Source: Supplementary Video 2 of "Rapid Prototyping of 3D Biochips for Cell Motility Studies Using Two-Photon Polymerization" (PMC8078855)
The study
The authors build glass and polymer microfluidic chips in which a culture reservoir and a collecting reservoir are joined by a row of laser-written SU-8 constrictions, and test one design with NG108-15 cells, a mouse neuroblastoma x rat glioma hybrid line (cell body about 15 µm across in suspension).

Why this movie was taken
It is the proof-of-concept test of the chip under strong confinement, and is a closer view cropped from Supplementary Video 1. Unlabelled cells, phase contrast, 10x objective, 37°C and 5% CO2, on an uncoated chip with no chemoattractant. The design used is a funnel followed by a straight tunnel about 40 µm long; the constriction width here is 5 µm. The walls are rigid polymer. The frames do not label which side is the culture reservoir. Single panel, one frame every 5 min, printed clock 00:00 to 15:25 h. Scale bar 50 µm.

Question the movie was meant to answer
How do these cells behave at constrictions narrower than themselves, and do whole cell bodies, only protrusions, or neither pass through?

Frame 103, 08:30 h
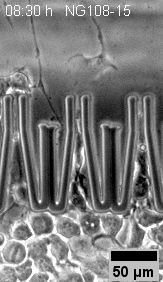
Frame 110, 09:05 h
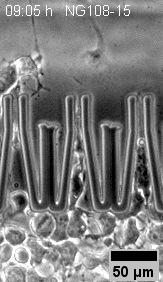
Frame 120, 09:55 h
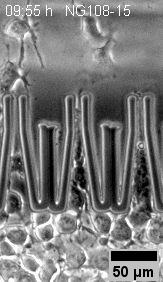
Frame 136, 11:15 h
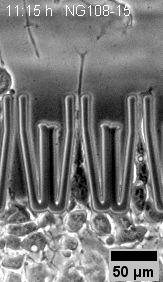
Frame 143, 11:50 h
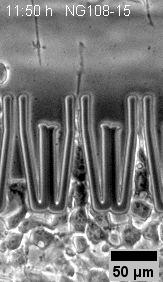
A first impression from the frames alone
A cell already across may tow the middle neurite-like process out of the tunnel. Frames: a branch of the far cell meets the ragged tip at the middle exit at about 10:20-10:30. The meeting point then moves outward by roughly 20 µm by 11:00, as the far cell shifts away. When the strand parts, a process about 45 µm long stays extended. Before contact this front reached the exit only as a small tip. The right-hand process also reached its exit, made no such contact in view, and later withdrew. Established: neurites can lengthen when pulled. Inference: intercellular adhesion gave the process traction that the uncoated floor did not, so earlier crossers could recruit later ones. One positive and one negative case cannot establish this. The process also collapsed and regrew later by itself, so it can extend without towing.

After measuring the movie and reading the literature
Neurite touched a far cell; towing not shown
A nerve-like process poking out of a 5 µm tunnel joined a cell on the far side for about 50 minutes while it lengthened, but it kept its length when the link broke, later regrew longer alone, and two of twelve tunnels grew comparable processes without visible contact, so towing is not needed, although pulling was never measured.

Tests first: force, strand cutting, labelling and passage rates with and without contact are what a towing claim needs, and none can be run here. What follows rests on one contact episode.

Once a cell in the funnel sends a process through the tunnel, does a cell already across help by pulling? The event is real. A distinct strand joins the middle process to a far cell from frame 125 to 135, while the process lengthens from about 17 to 42 µm. The walls are stable within 0.4 px. The tip was already 12-14 µm out at 121-122, but far-cell lamella lay near the exit from 113, so contact may have come earlier.

Towing by the departing cell fits poorly. In Video 1, the same recording seen wider, the far body moves about 13 px while the tip moves 5, then the body moves 10 while the tip moves 20. At the break the tip does not visibly recoil. It collapses at 139, then regrows alone to about 58 µm at 1.4 µm/min, against 0.8 in the fastest joined stretch. A cell body emerges about 2 h after the break.

Four outgrowths without visible contact were scored. Three reached about 45 µm or more: the lone regrowth, tunnel 6 (mostly a thin thread beyond 25-30 µm) and tunnel 9, the last two checked at every kept frame. The fourth, the right tunnel, stayed within about 10 px of its exit. So contact is not required in these cases; whether it raises the odds is unknown, since the chamber becomes too crowded to count.

Several facts favour some help from contact. The fastest joined growth occurs during it. From 131 to 133 the strand shortens as the tip advances. The collapse comes 10-20 min after the link is lost. The right process, untouched, failed. The lone regrowth may have followed prepared ground. A brief pull or foothold therefore remains possible.

The best reading, inferred, is a self-advancing growth cone that met a neighbour. The paper already reports this process extending, retracting and branching; Figure 5C shows it just after the break, without mentioning contact. The nearest published result opened is the review of axon towing; NG108-15 collapse and retraction are also published. The observation stands; the towing inference is not supported.

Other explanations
A. Towing by the departing far-cell body (about 10%). For: joined for about 25 µm of lengthening; bow at 130 straightens by 131; right process without contact failed; collapse after the break. Against: body/tip mismatch, no recoil, 3 of 4 contact-free outgrowths reach about 45 µm or more.
B. Contact helps without body movement: the strand contracts, or the partner's branch gives footing (about 20%). For: from 131 to 133 the far node moves about 9 px inward and the tip about 7 px outward, strand 38 to 22 px; collapse after the break. Against: strand lengthens at 134 and breaks by 136 while the tip still advances; kink at 133. Not excluded.
C. The visible outer part belongs to the far cell (about 5%). Unlabelled phase contrast cannot mark the boundary. Against: what remains after the break is continuous with the tunnel and collapses and regrows from it.
D. Drift or spliced frames: excluded at this size.

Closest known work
PMC4532915 (opened by search terms), nearest: reviews tension-driven axon growth, including Weiss's 'towing' by a migrating partner cell and the lateral line. Same: a process lengthening while attached to a moving cell. Differs: tension was applied or argued there; here it is not shown.
PMC3705140 (opened by search terms): NG108-15 growth-cone collapse and pull retraction, maximal speeds averaging 4.2, up to 9.6 µm/min. The 26 µm collapse in one 5 min step (at least 5 µm/min) fits. Differs: no tunnels or towing in passages read.
PMC10937189 (opened by search terms): N-cadherin on neurite-like contacts between leader glioma cells. Same: thread-like links between tumour cells. Differs: no tunnel towing in passages read.
Left as new: only the unreported single contact episode; no new mechanism.

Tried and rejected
Automatic tip trace: runs into the strand. Kymographs of all 12 tunnels: too crowded after about frame 300 to count passage with and without contact, so no rate is claimed. Tip-node correlation: too few steps; the lag-2 value of -0.74 is reported but not relied on. Tunnel 9 collapse at 273-275 as contact-induced retraction: no touch seen. Later tunnel 9 and 10 processes as controls: other cells too near. My earlier statement that the tip grew before contact is withdrawn as unproven (lamella near the exit at 113-116).

